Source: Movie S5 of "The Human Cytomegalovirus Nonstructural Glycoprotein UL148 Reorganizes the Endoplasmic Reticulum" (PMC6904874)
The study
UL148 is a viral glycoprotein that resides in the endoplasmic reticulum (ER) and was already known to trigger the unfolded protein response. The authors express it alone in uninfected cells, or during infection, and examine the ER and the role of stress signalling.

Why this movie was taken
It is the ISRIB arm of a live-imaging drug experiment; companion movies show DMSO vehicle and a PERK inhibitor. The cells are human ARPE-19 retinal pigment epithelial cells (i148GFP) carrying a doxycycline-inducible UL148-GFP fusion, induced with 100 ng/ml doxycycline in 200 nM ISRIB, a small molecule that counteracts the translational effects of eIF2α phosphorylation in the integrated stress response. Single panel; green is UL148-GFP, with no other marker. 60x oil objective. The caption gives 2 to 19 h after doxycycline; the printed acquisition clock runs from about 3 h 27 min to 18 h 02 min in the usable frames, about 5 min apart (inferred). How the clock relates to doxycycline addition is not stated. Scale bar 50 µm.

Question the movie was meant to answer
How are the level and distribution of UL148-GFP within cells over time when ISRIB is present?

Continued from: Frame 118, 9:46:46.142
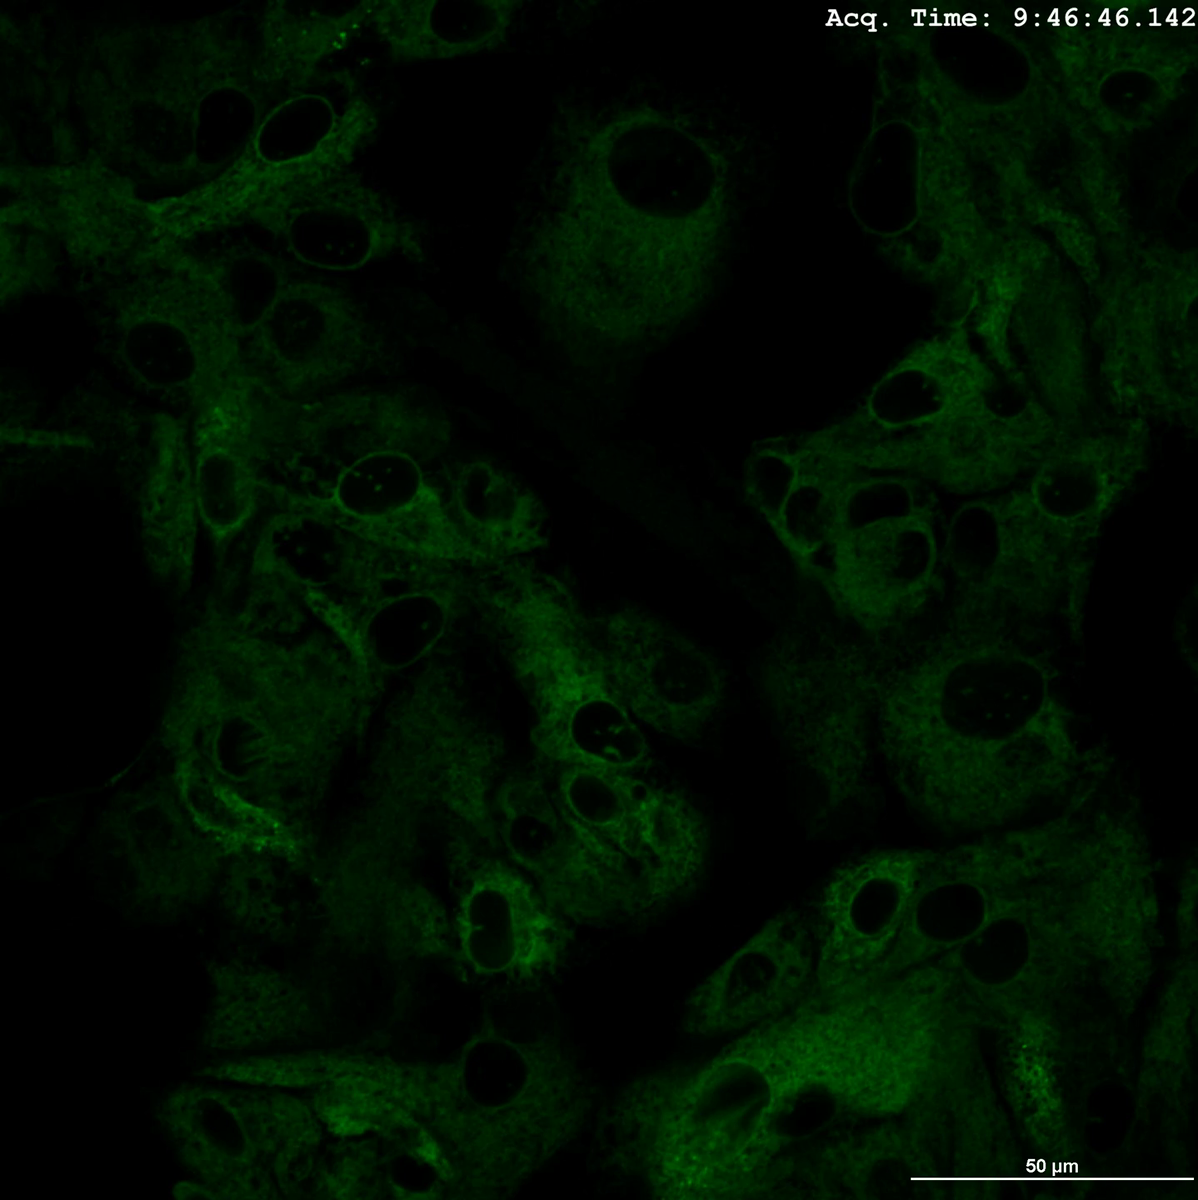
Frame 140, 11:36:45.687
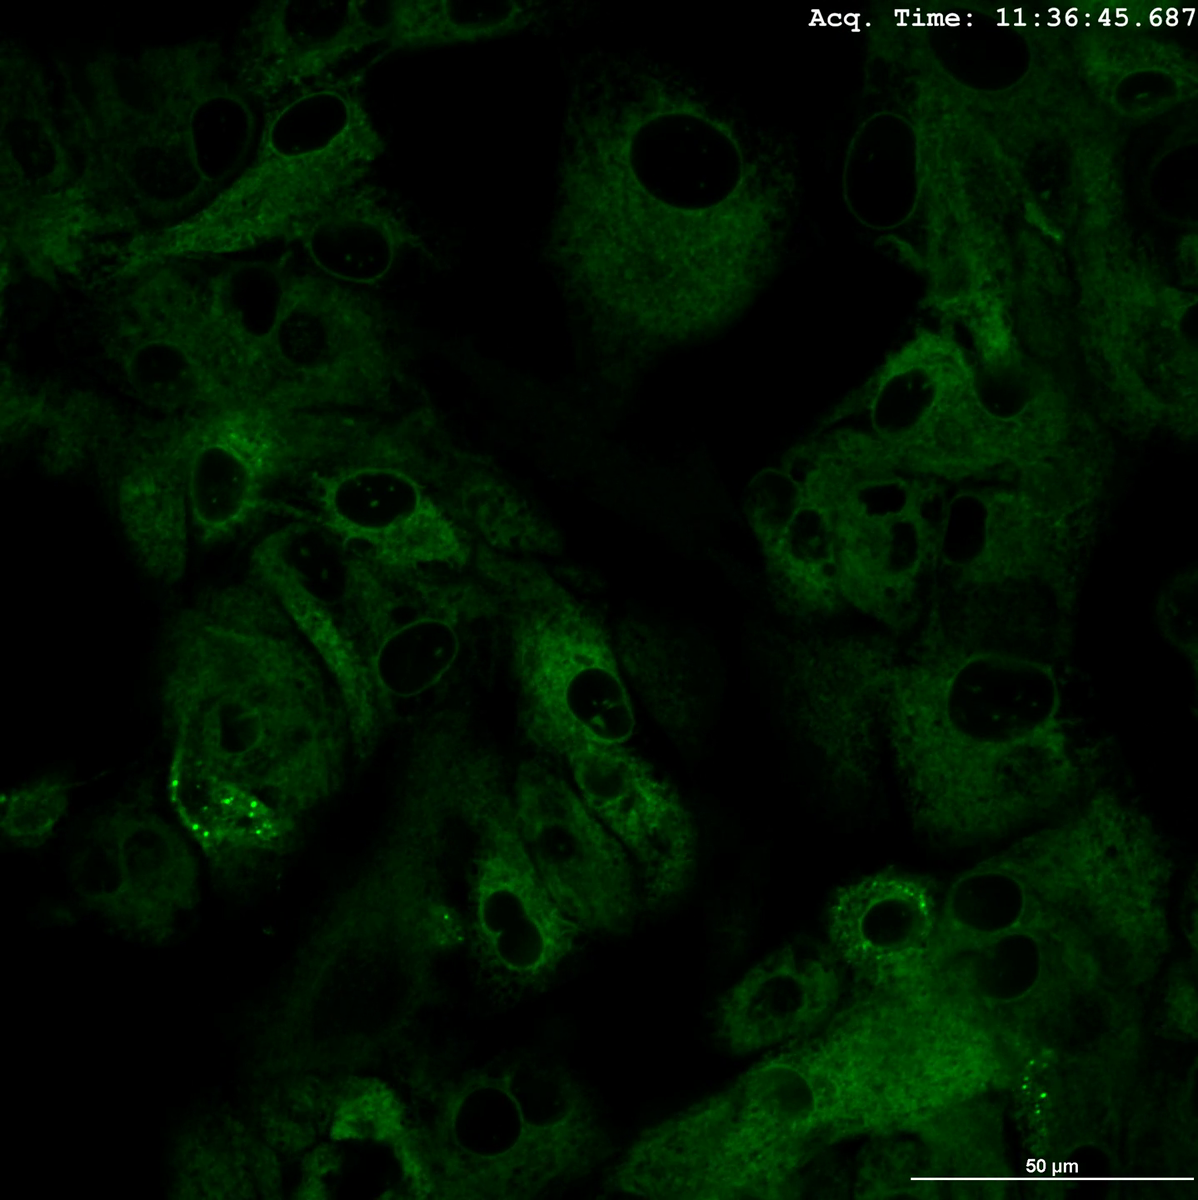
A minority of cells now begin to gather UL148-GFP into discrete puncta, while most keep it diffuse in brightening ER and nuclear rims. In the band beside the cell with broad, swirling cytoplasm, granular strands resolve into beads by about 10 h 10 min. Over the next hour and a half about twenty beads become brighter and better separated, with weaker signal between them. A compact cell next to the strongest diffuse expresser gains a perinuclear ring of specks from about 10 h 30 min, and another granular strip thins to a few bright points.

This looks like UL148 concentrating within existing ER, perhaps by self-association as its level rises, and it makes autofluorescence a weaker explanation for the granular strips. Delivery to degradative vesicles is still possible. The strongest diffuse expresser, which is the cell that carried the early granules, stays largely smooth, so total level alone probably does not decide when clusters form. ISRIB therefore does not prevent all small puncta, though large clusters remain absent.

The collar around the indented nucleus loosens as that nucleus becomes more lobed, which fits reshaping rather than lasting clustering.

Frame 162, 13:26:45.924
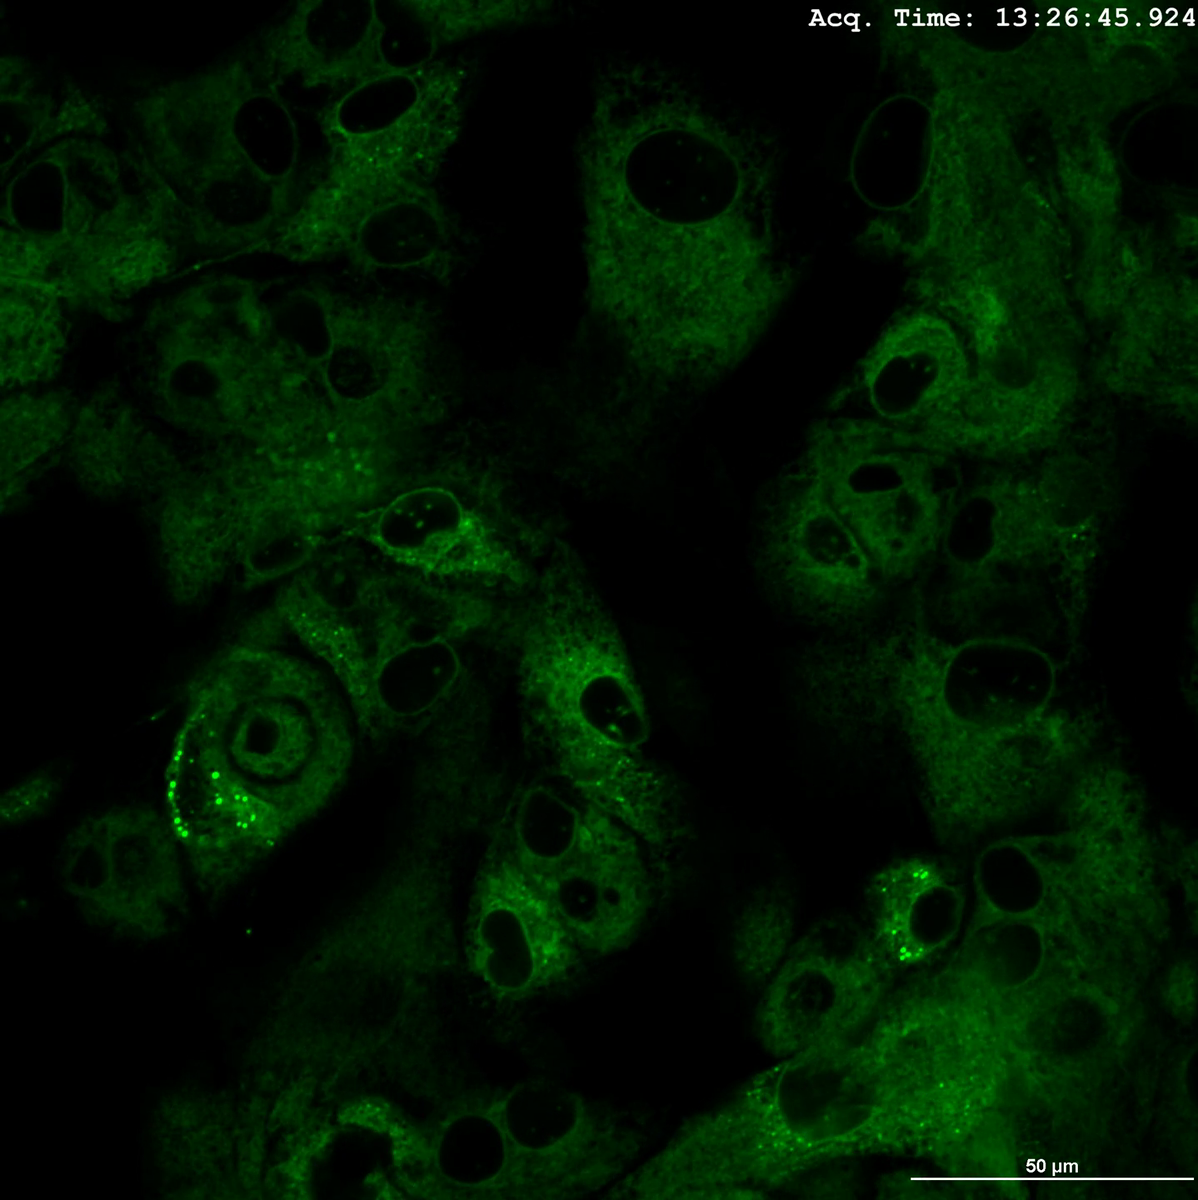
More cells now gather UL148-GFP into puncta, while existing puncta coarsen. In the compact cell, the ring of fine perinuclear specks becomes fewer, larger bright bodies on one side of its nucleus. The beads beside the swirling cell also enlarge and stay separate. Fusion of clusters, or recruitment from surrounding ER, could produce this; crowding of vesicles and cell reshaping remain alternatives.

Specks appear at about 12 h 35 min in the tapering extension beside the brightest diffuse expresser, at about 12 h 45 min in a cell above the indented-nucleus collar, and at about 13 h in the brightest expresser itself, which they pepper by the end. The tapered cell with several bright spots in its nucleus stays reticular until about 13 h 10 min, then shows its first specks. The brightest cell thus clusters nearly three hours after the band beside the swirling cell: UL148 abundance may promote clustering without setting its onset alone. Beside another nucleus, specks appear early, then vary and spread out, while one granular strip disappears, perhaps by leaving focus.

Diffuse ER signal and nuclear rims persist, so only part of the UL148 pool is clustered. Under ISRIB, puncta formation is therefore spreading, though large aggregates remain uncommon.

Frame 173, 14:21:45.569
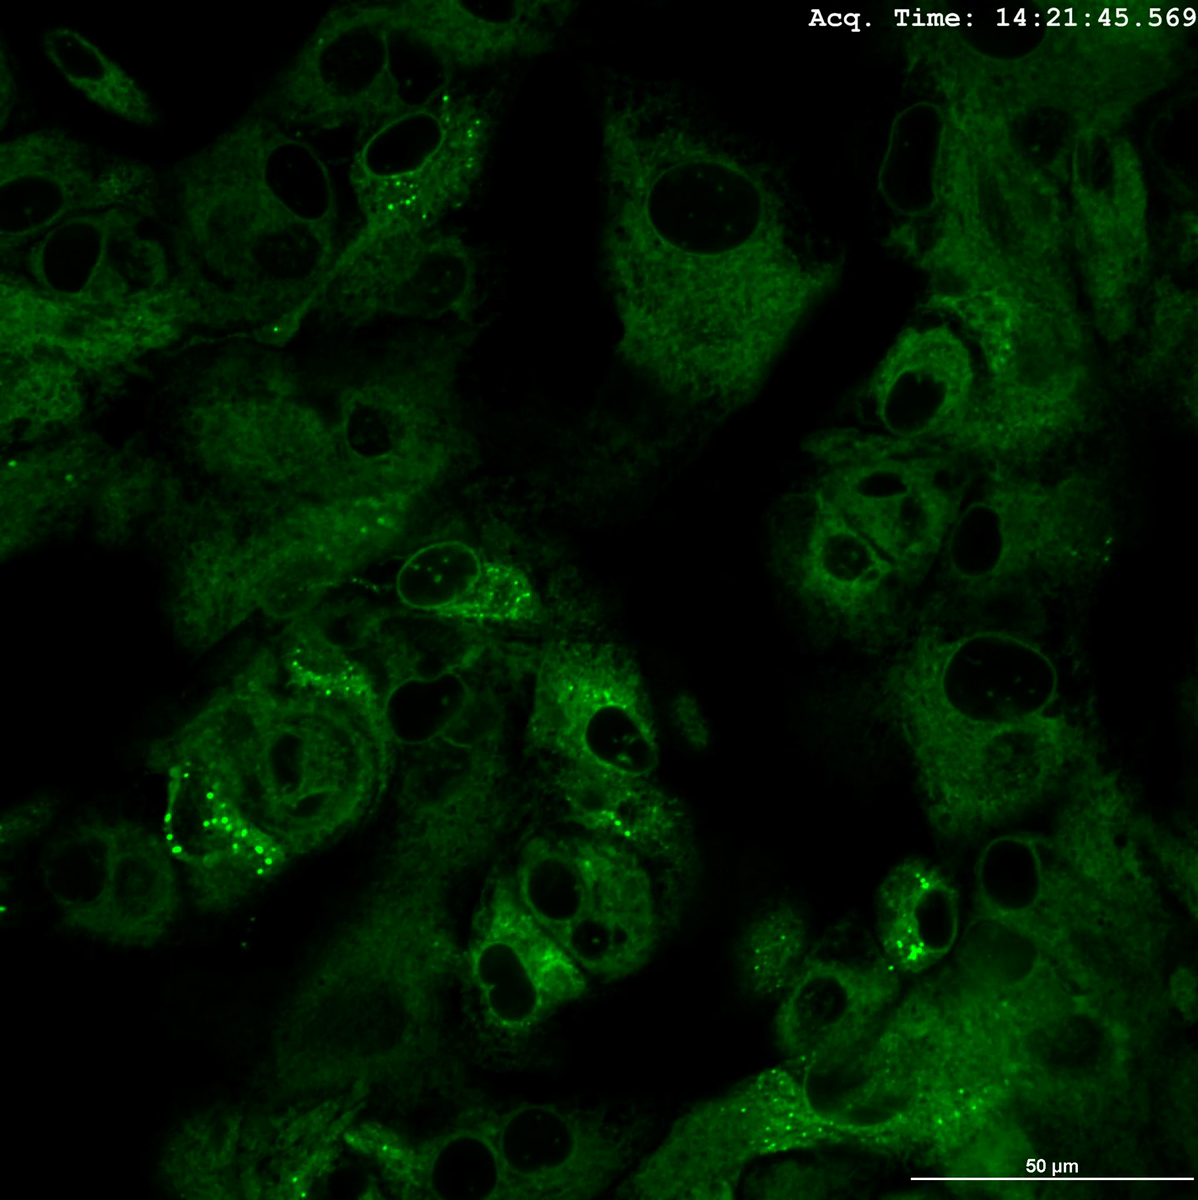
Clustering spreads to more cells while UL148-GFP keeps accumulating: the diffuse ER signal rises by about 8% in this hour, at the same steady rate as before, and the punctate share grows faster. In the cell near the upper edge with an oval nucleus, fine specks gradually give way over the hour to fewer, brighter puncta beside the nucleus, with smoother ER between them. This suggests UL148 is being drawn from surrounding ER or that small clusters are merging, although the cell also narrows into a tail, which could crowd its contents. The tapered cell becomes more compact and densely speckled, and the granular strip beside the swirling cell sharpens into beads.

The established beads there stay separate and persist while their cell reshapes, so they are durable structures. Bodies in the compact cell draw closer together, possibly fusing. The large isolated cell keeps diffuse, reticular ER, and nuclear rims persist widely. Under ISRIB, clustering therefore remains asynchronous and partial; without an ER or lysosome marker, degradative vesicles cannot be excluded.

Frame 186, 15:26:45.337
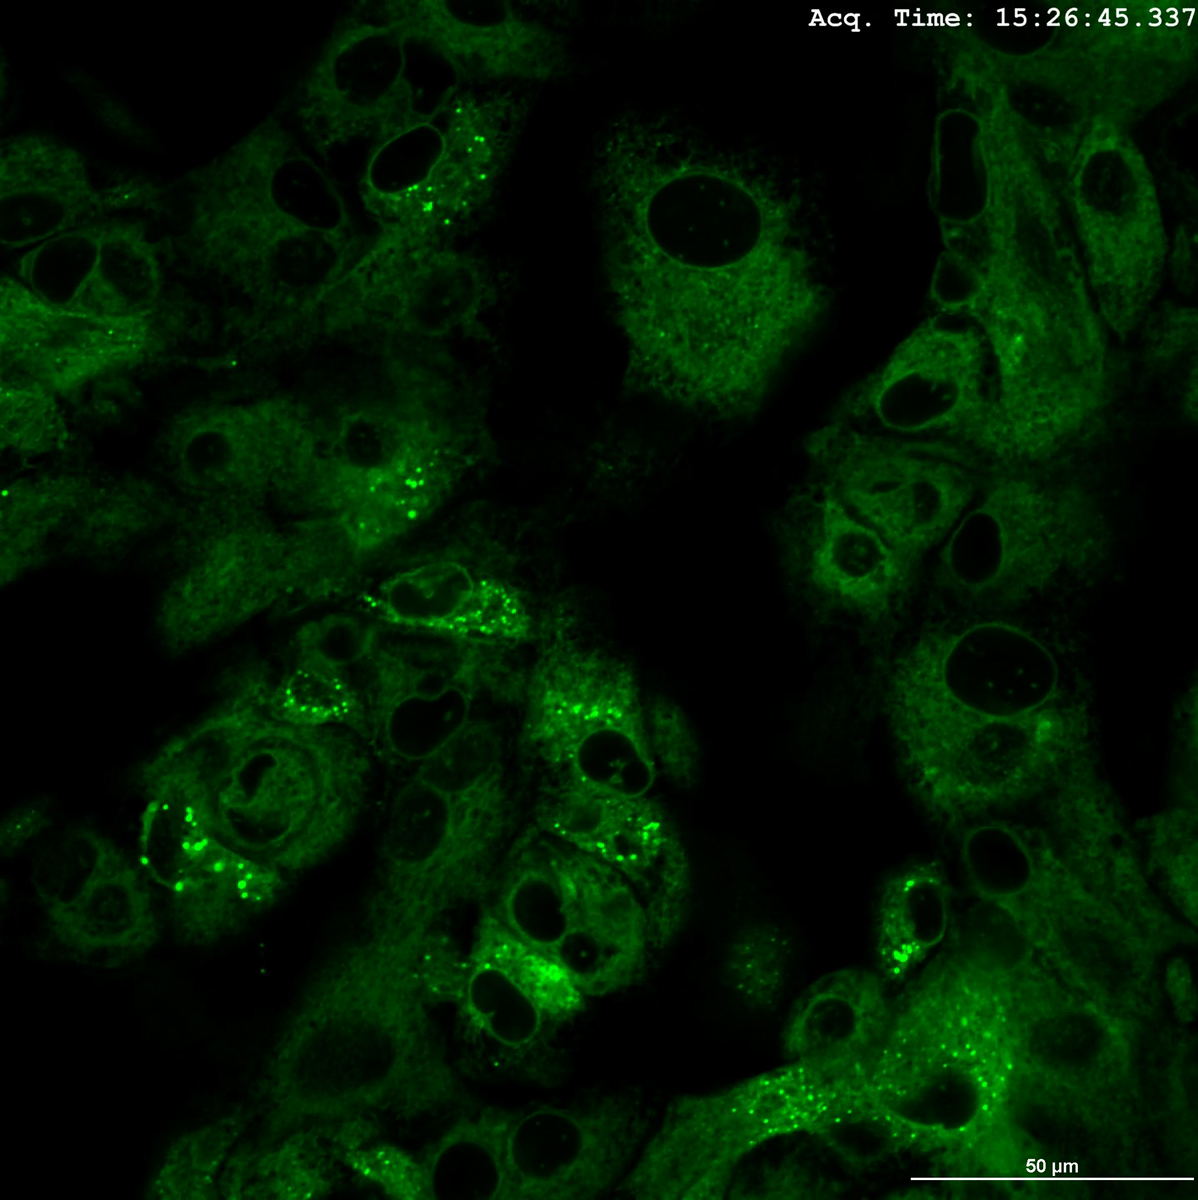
More cells now cross into clustering, and cells that had fine specks concentrate UL148-GFP into brighter puncta, while diffuse signal keeps rising slowly elsewhere. In the broad cell above the tapered one, a few faint specks at the start become a distinct group of bright puncta near a nucleus, beginning at about 14 h 35 min and enlarging over the following half hour. The two neighbouring cells above the indented-nucleus collar also gain larger, clearer puncta. Recruitment from surrounding ER or merging of small clusters would explain this.

The granular strip beside the swirling cell opens into a ring of beads around a dark centre, probably a small nucleus, suggesting clusters in perinuclear ER rather than a linear deposit. The collar's bright side intensifies and becomes grainy, so early clustering is now plausible there too.

Established beads persist as their cell reshapes. The large isolated cell draws in its margins and shows faint specks, but remains mainly reticular. ISRIB thus still permits gradual, cell-by-cell clustering; what the puncta are remains unresolved.

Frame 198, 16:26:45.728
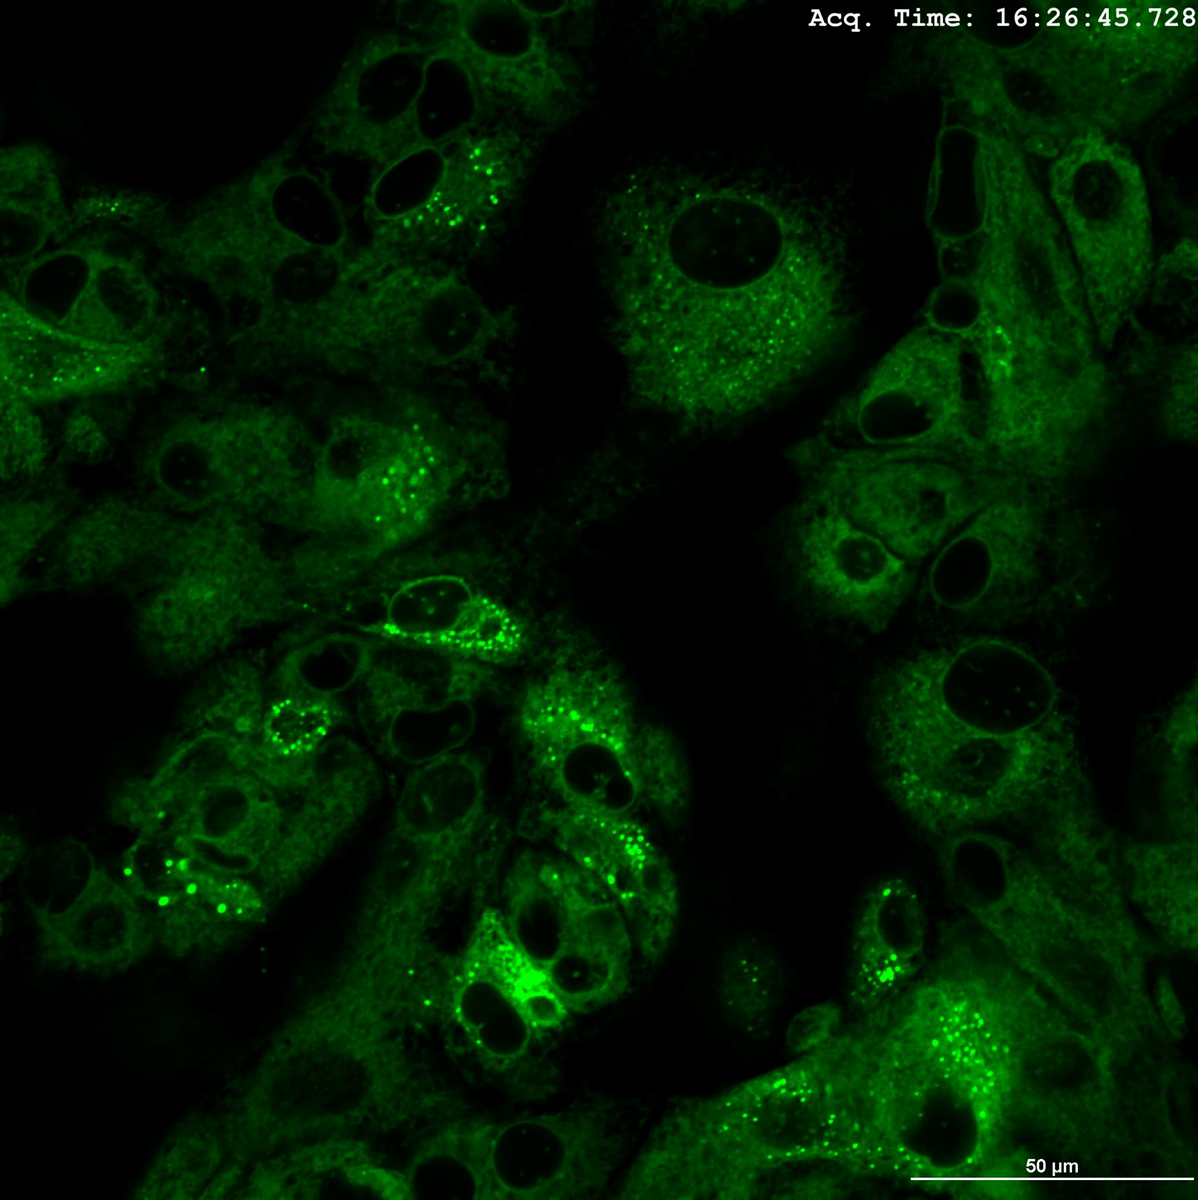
UL148-GFP now clusters even in the large isolated cell, the clearest holdout. Its reticular ER gains scattered small puncta steadily through this hour, roughly doubling those already there by 16 h, so ISRIB has not kept this cell diffuse. Its ER network still surrounds the specks, and its diffuse level stops rising while the cell's total signal still climbs, as expected if new or existing UL148 is being gathered from the network.

In the brightest expresser, puncta become larger and more distinct above its nucleus, while its neighbouring extension trades dense fine specks for fewer, separated ones. Merging or recruitment from surrounding ER would explain that, although flattening or a changed optical section could also thin the specks.

The indented-nucleus collar brightens and grows grainier, and wraps a small round dark compartment, probably a vacuole or nuclear lobe. Local accumulation or compression could both contribute. The perinuclear bead ring beside the swirling cell persists with clearly separate beads, and the older, larger beads shift as their cell deforms without dispersing. Several other cells stay diffuse, so clustering remains asynchronous.

